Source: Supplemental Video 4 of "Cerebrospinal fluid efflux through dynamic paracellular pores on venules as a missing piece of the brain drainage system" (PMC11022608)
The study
The authues inject fluorescent tracers into the CSF of living, anaesthetised mice and film the cortex through a closed cranial window, to follow how CSF and interstitial fluid move around brain venules and leave the brain, in healthy mice and in an Alzheimer's disease model.

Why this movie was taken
It belongs to the Alzheimer-model part, which by the methods uses APP/PS1 transgenic males 13-18 months old. The tracer FD4 (fluorescein-dextran, 4 kDa; green) was infused into the cisterna magna and marks CSF. Only green is shown, in one panel. It is probably the CCD imaging mode (up to about 100 µm below the surface), but this is not stated for the movie. Vessels are not separately labelled here. The dashed circles, small arrows and printed sentence were added by the authors; the sentence is their interpretation. Scale bar 100 µm; no clock is printed and the frame interval is not given.

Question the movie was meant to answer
How does CSF tracer move and distribute in and around cortical blood vessels in Alzheimer-model mice over time?

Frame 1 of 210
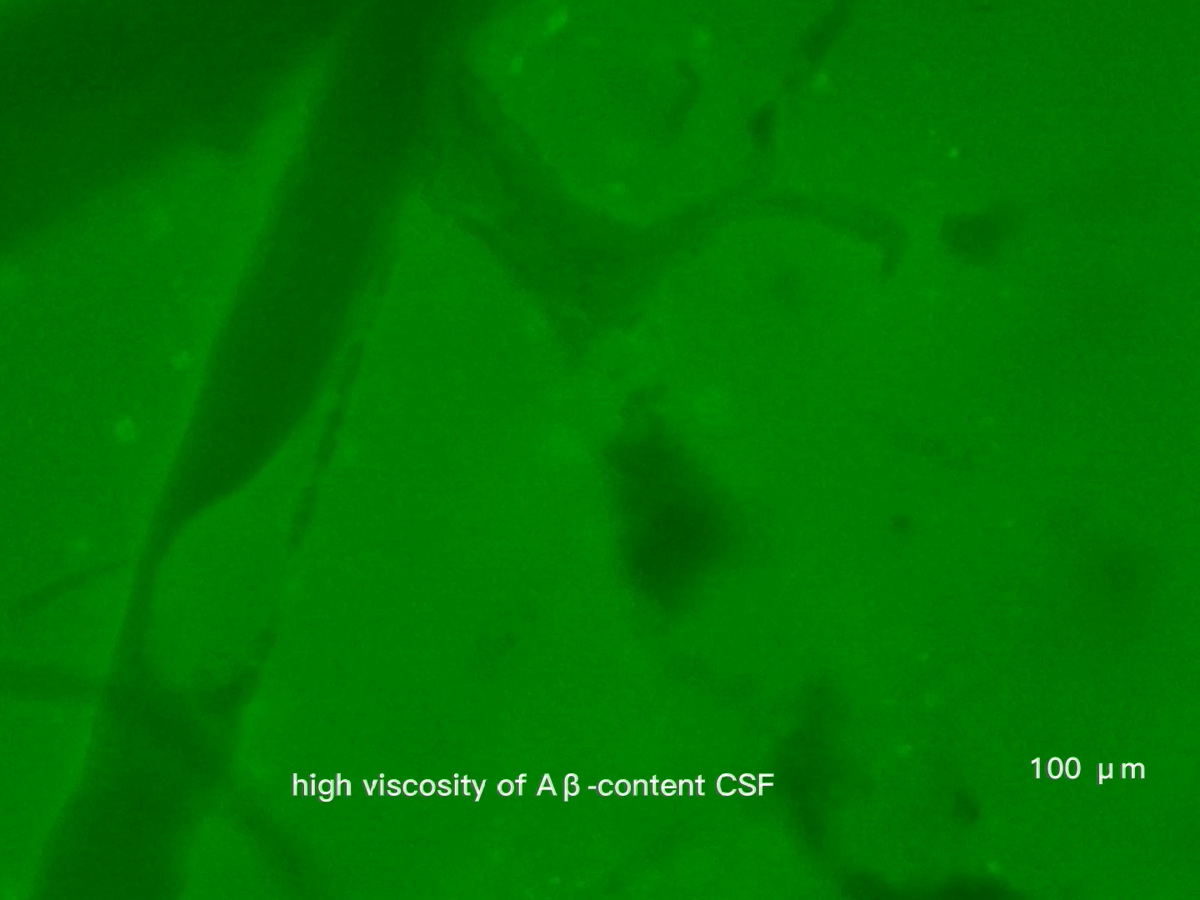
The system is the surface of an aged APP/PS1 mouse cortex, where pial and shallow cortical vessels lie next to CSF-filled spaces. CSF flows over the brain, enters along perivascular spaces and exchanges with interstitial fluid; whether it then leaves through venules is the question. FD4 marks this fluid, and an intact blood-brain barrier should largely keep it out of blood. In APP/PS1 mice, vessel-wall amyloid has been reported on surface arteries but not veins (PMC7643327). The printed "high viscosity" is the authors' inference, and a still frame cannot test it.

Tracer or autofluorescence already fills the tissue almost evenly, and blood leaves the vessels dark. A trunk about 80 µm wide, probably a venule, narrows to a thin neck beside a smooth, rounded pocket as bright as tissue, then widens again. A fine, beaded dark line passes the pocket's other side, in line with the wall of the wide segment below. It may be a separate vessel, but it could equally be the venule's far edge, with a thin film of blood on each wall and clear or tracer-filled fluid between. A faint bright rim follows the trunk's straight wall, perhaps perivenous fluid. Scattered bright spots could be tracer-laden perivascular cells or autofluorescent deposits. Flow cannot yet be judged.

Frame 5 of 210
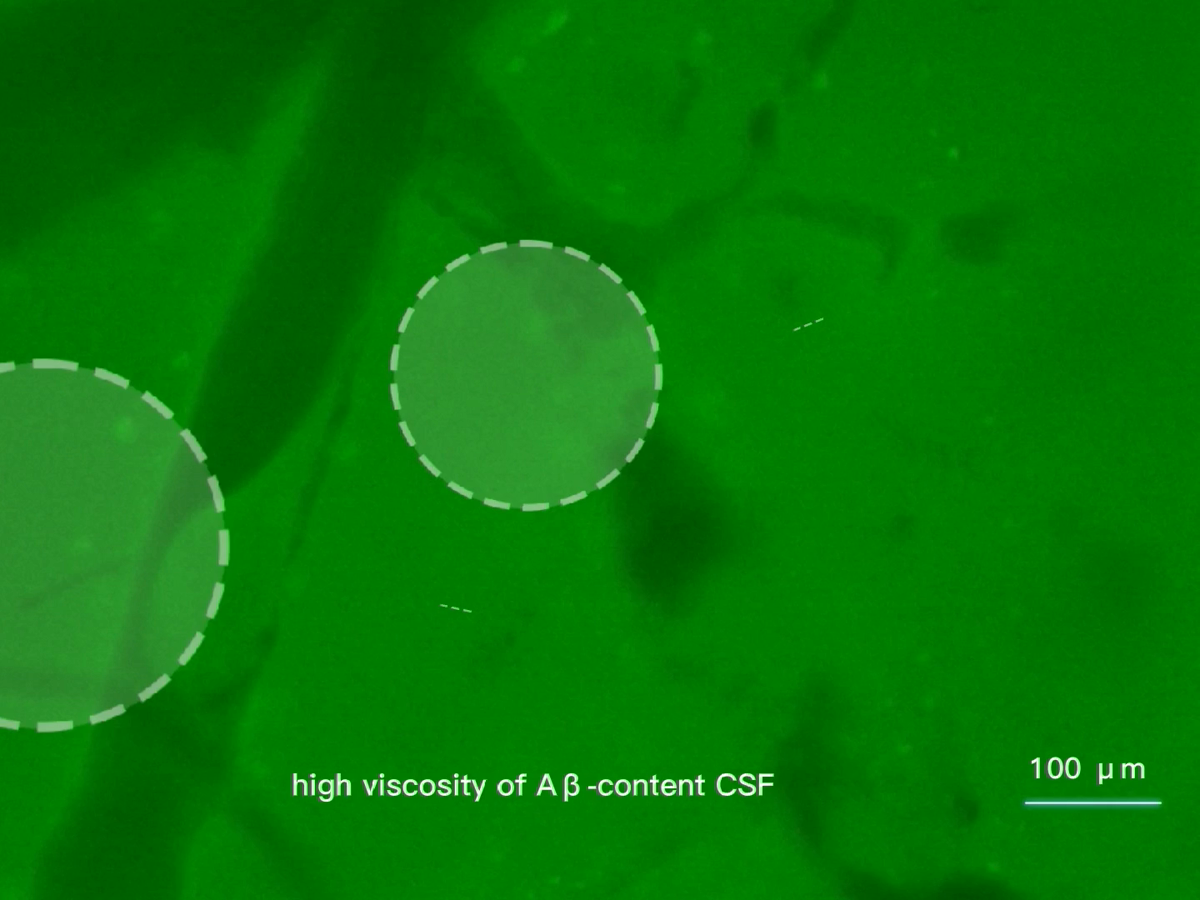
The CSF tracer shows no clear redistribution over this short interval. FD4 still fills the tissue around the vessels almost evenly, no moving front appears, and the faint rim along the trunk's straight wall is unchanged. The paler discs are graphics, not tracer accumulation. This fits a nearly equilibrated or slowly moving pool, but with an unknown frame interval it cannot show that amyloid has made the CSF viscous.

The blood side changes slightly. In the fine line beside the trunk, the dark segments partly merge. Red cells rearranging in a thin vessel, or in a film of blood along the venule's far wall, could do this, but no segment can be followed to give a direction. A thin branch now links more clearly to the curved vessel, while the broad branch nearby looks fainter. A small focal shift could explain both, so neither is evidence of dilation or drainage. The pocket beside the neck keeps its rounded border, so nothing is yet seen to move along the venule.

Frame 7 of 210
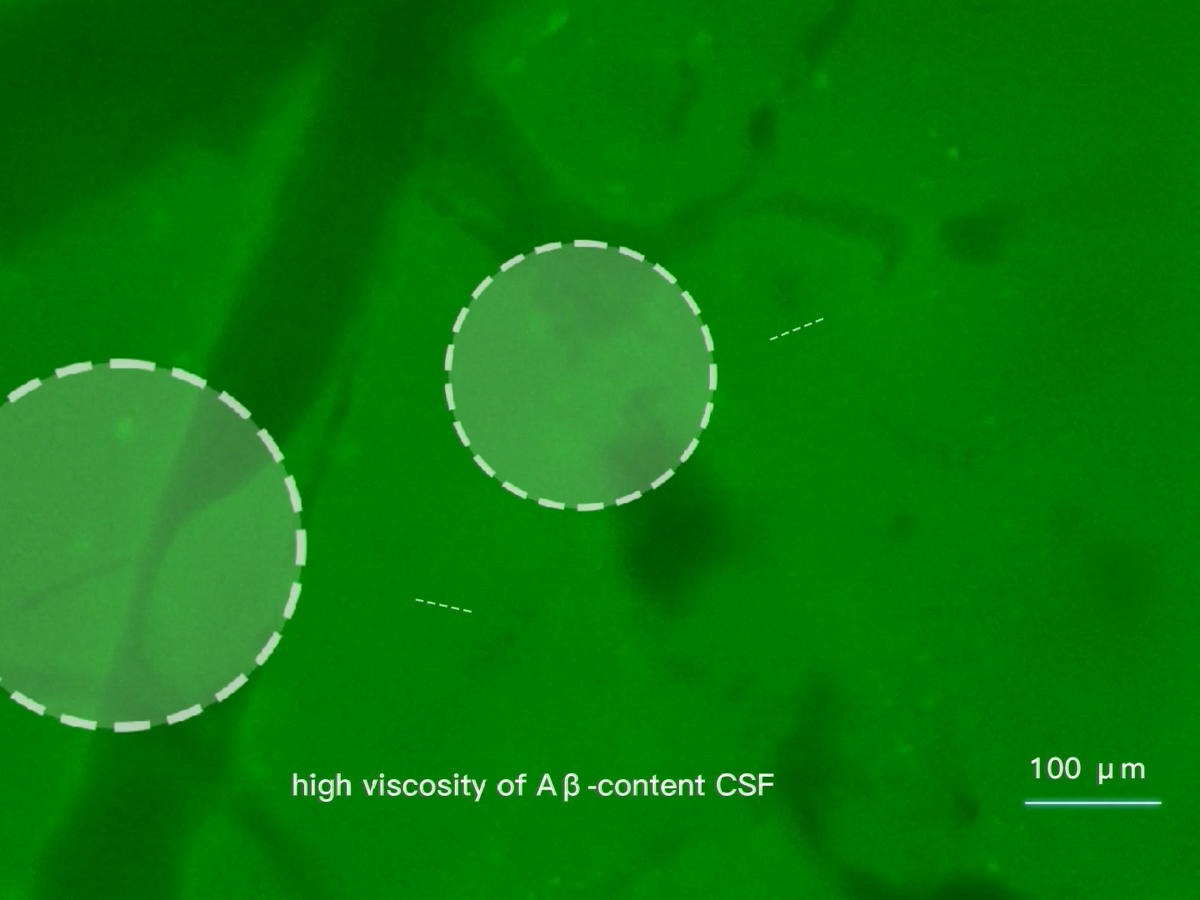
Nothing about the CSF tracer or blood flow can be learned from this interval, because the same tissue image is held while the authors' graphics move over it. FD4 therefore fills the tissue exactly as before, the bright perivascular spots keep their places, and the venule keeps its wide trunk, narrow neck and rounded pocket.

The lumen looks paler near the neck only because the translucent disc now covers it, so this is not tracer entering the blood. The unchanged segments in the fine line are not evidence of stalled blood, and the still tracer field is not evidence of slow or viscous CSF.

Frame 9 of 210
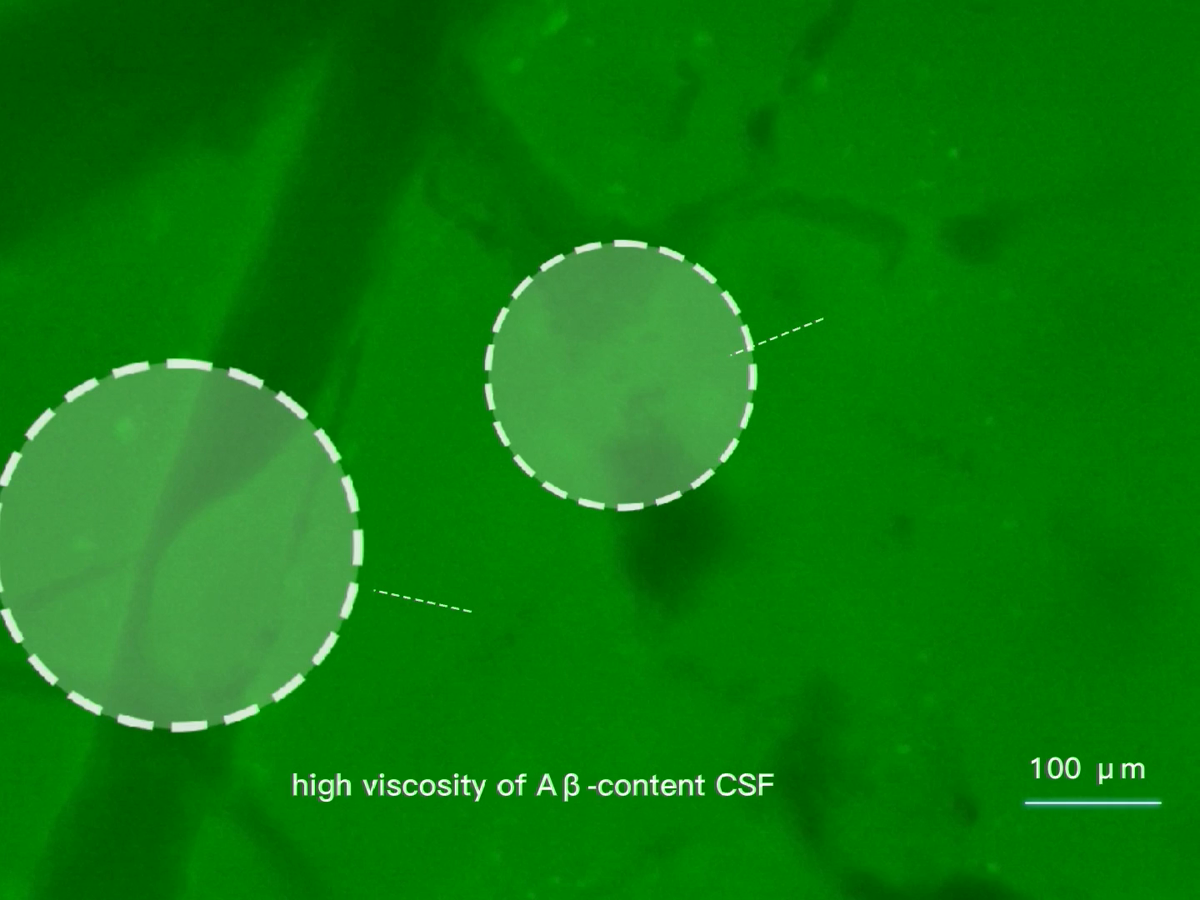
The vessels change a little in appearance while the CSF tracer does not: FD4 still fills the tissue up to the venule wall, with no front to indicate drainage. The broad branch near the top of the probable venule darkens again, while the thin branch beside it loses its clear link toward the curved vessel. This reverses the earlier change, so it is more likely tissue moving slightly through focus, perhaps with breathing or pulse, than lasting dilation or constriction. Varying blood filling remains possible.

The fine line's upper dark stretch pales a little. A small dark streak farther along its course, beside the neck, was present from the start and remains. Streak and line lie on one straight course with the wall of the wide segment below, which would suit a broken film of blood along that wall as well as a separate vessel. The neck and the pocket beside it keep their shape. The sliding discs are graphics, so their motion is not evidence of slow or viscous CSF.

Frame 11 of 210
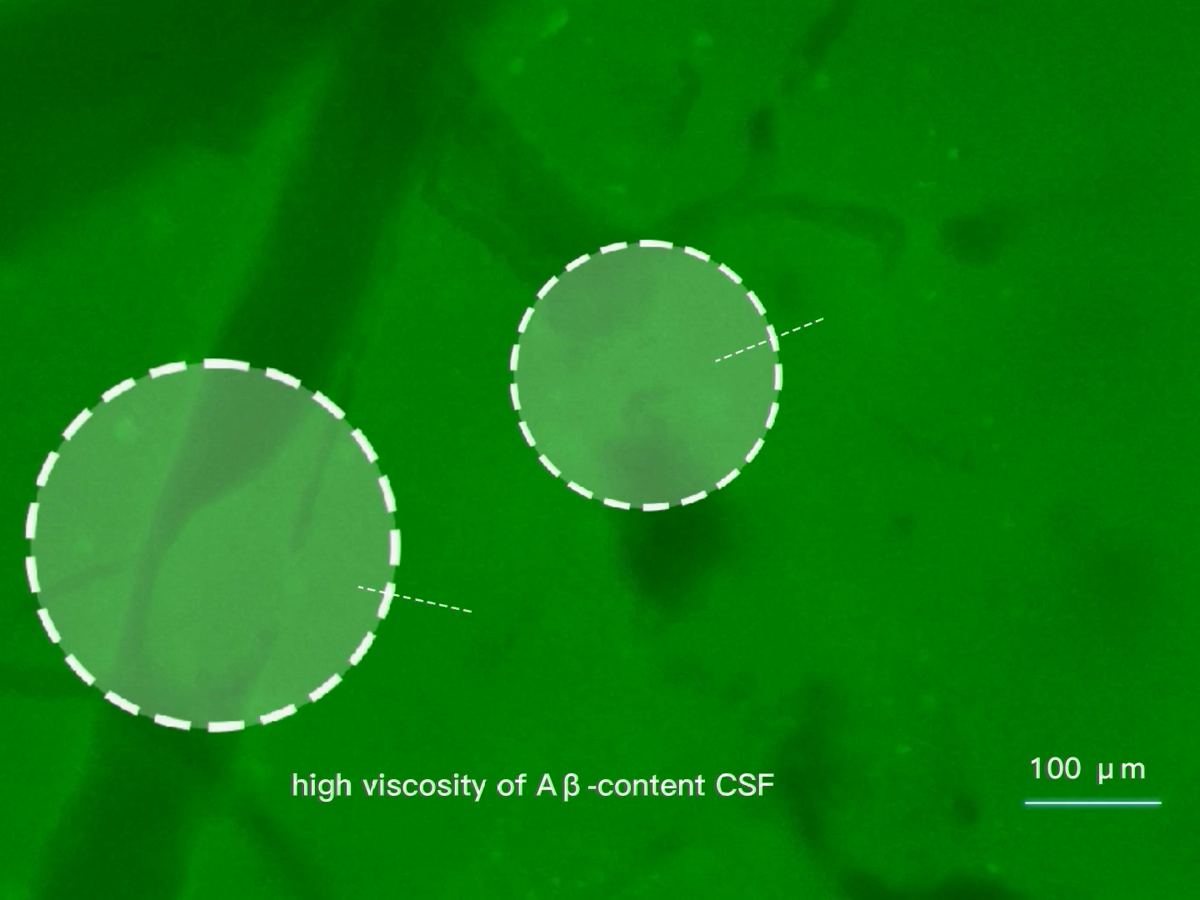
The dark content of the fine line beside the probable venule changes, while the CSF tracer stays put. The stretch beside the trunk's taper becomes darker and ends abruptly partway past the pocket. Red cells gathering in a small vessel, or a film of blood thickening along the venule's far wall, would absorb more light this way, but a single changed view cannot establish direction or speed. The thin branch near the top of the venule also becomes more continuous, without the neighbouring broad branch clearly fading. Uneven red-cell filling could explain this, though small focus changes remain possible.

FD4 still reaches the vessel edges without forming a front, and the neck and the rounded pocket keep their shape. So the changing line is not evidence of CSF drainage, nor does it report CSF viscosity. The small dark streak beside the neck remains in place.

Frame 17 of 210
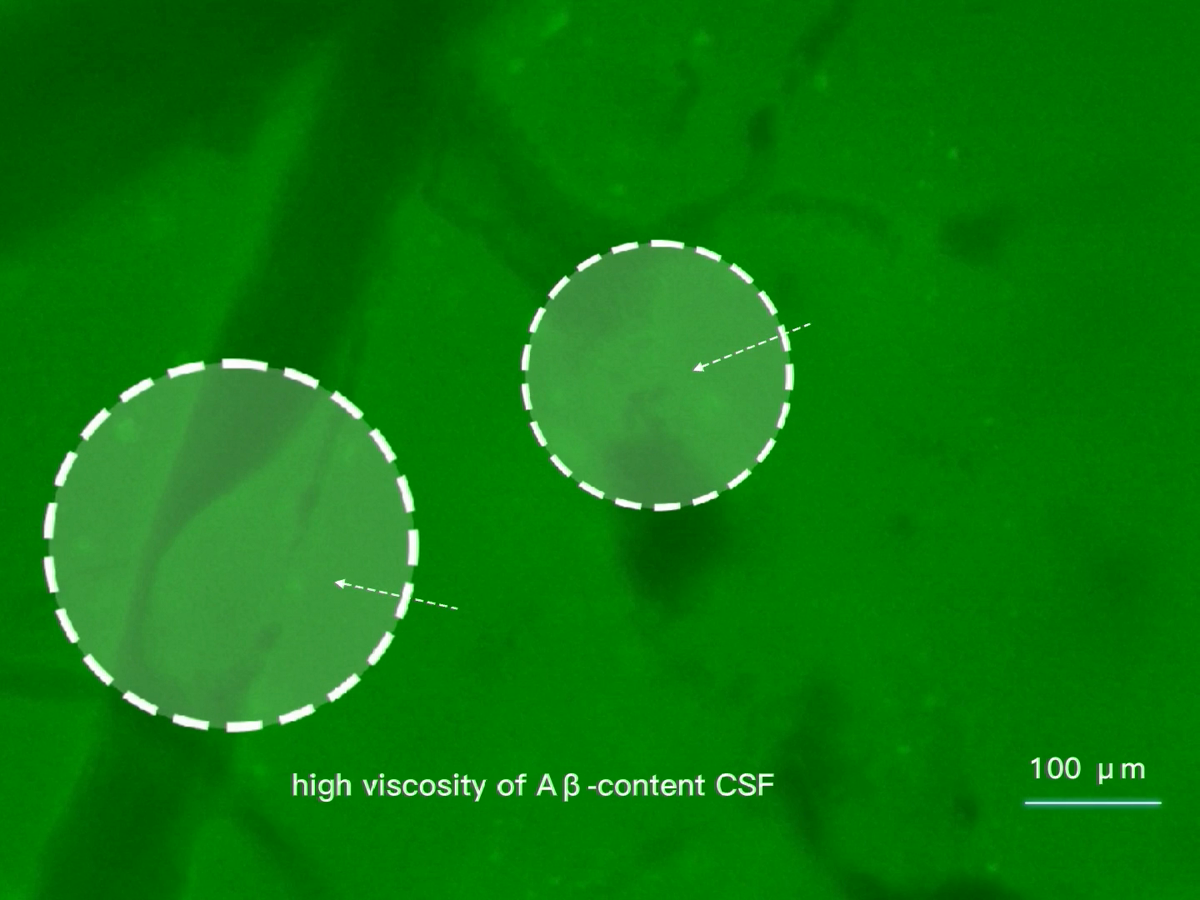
The system is nearly steady over this interval, in both the CSF tracer and the vessels. The fine line beside the probable venule pales a little where it passes the pocket, while its upper stretch and the short streak beside the neck stay dark. That small change does not separate red cells shifting in a thin layer from the cortex moving slightly through focus.

The streak slants into the shoulder of the wide segment below. It could be a tributary joining there, but it also sits where blood would be drawn into a wedge if a rounded plug of fluid met the venule's wall.

FD4 forms no front, the faint rim along the straight wall persists, and the pocket keeps its border. The authors' arrows imply a direction of flow that the tracer itself does not show.

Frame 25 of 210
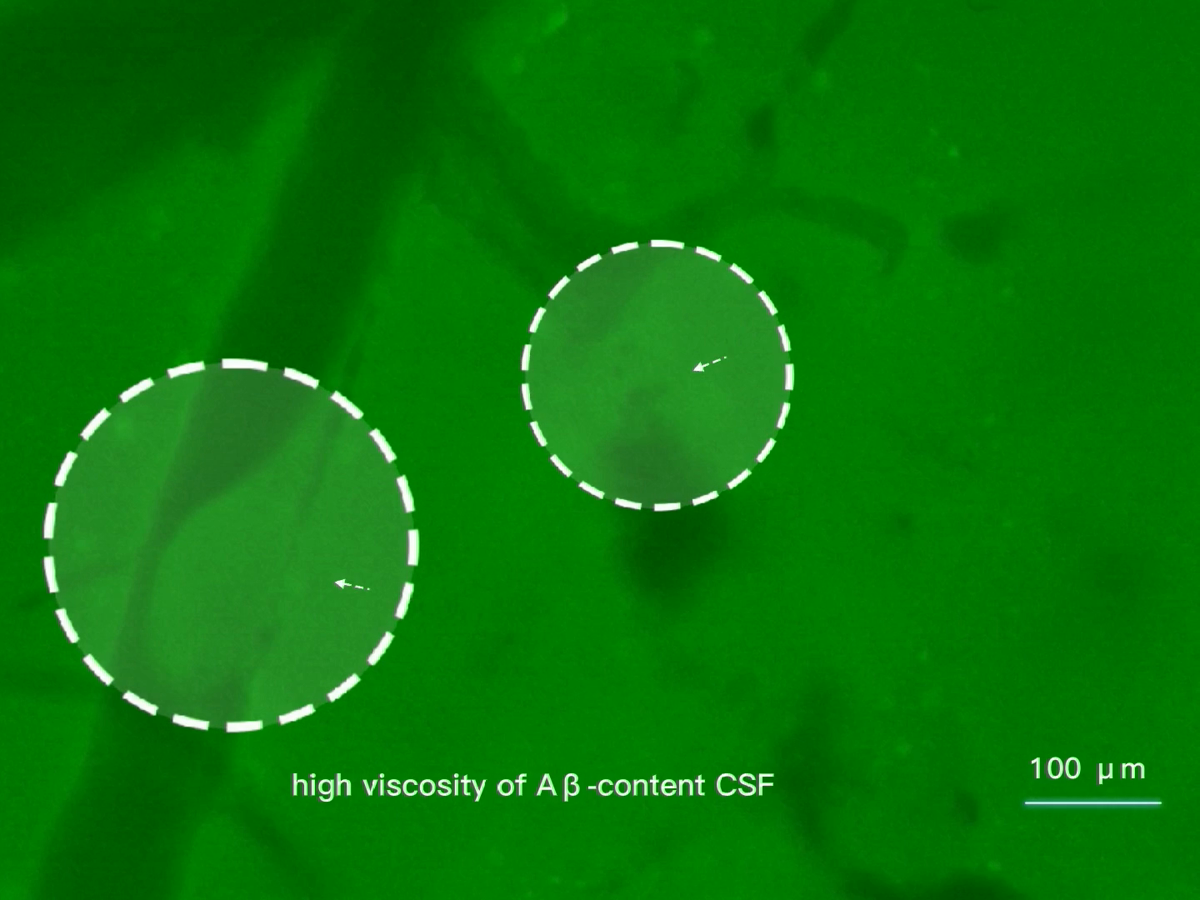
The CSF tracer still shows no net movement. FD4 fills the tissue up to the venule wall without a front, and the venule's neck and the pocket beside it keep their shape. The dimming inside the circles is the authors' overlay fading, not tracer being cleared.

The small dark structures change in opposite directions. The curved vessel ends darker and more continuous, with a sharp hook at its far end, while the thin branch that joined it loses its visible link. The fine line beside the venule stays dark along the trunk but fades where it passes the pocket, and the streak beside the neck also pales. Structures at different depths would trade contrast this way if breathing or pulse shifted the cortex through focus. Thin layers of red cells breaking up or redistributing could do the same to the line. The hook may be where the curved vessel dives into the cortex. Neither reading says anything about CSF viscosity.

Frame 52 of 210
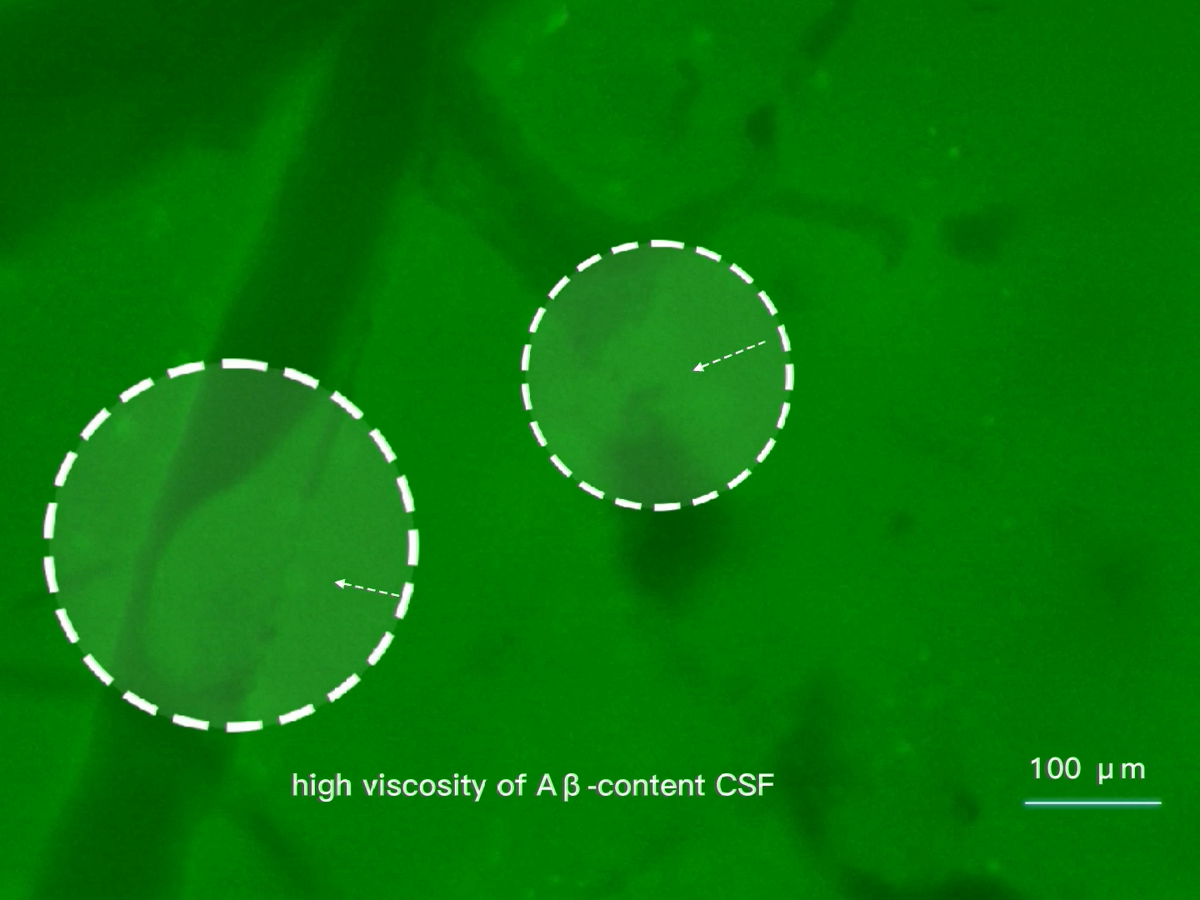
The CSF tracer remains near a steady state even over this longer interval. FD4 forms no front or depleted patch around the venule, the faint rim on its straight wall persists, and the main bright spots keep their places, as fixed cells or deposits would. Evenly mixed tracer cannot reveal flow, because incoming labelled fluid replaces outgoing fluid without changing brightness. The stillness therefore fits slow drainage, but also ordinary exchange. The arrows are redrawn repeatedly and do not follow any tracer.

The fine line beside the venule keeps its dark upper stretch, while the part passing the pocket darkens and then almost vanishes. The venule's straight wall and neck stay equally defined, so tissue motion is an incomplete explanation; red cells probably redistribute in a small vessel or in a thin film along the far wall. The pocket itself has not moved measurably. If it lies inside the lumen, blood here is close to standstill. The curved vessel's hook softens again as its thin branch reconnects, a reversible exchange rather than lasting dilation or constriction.

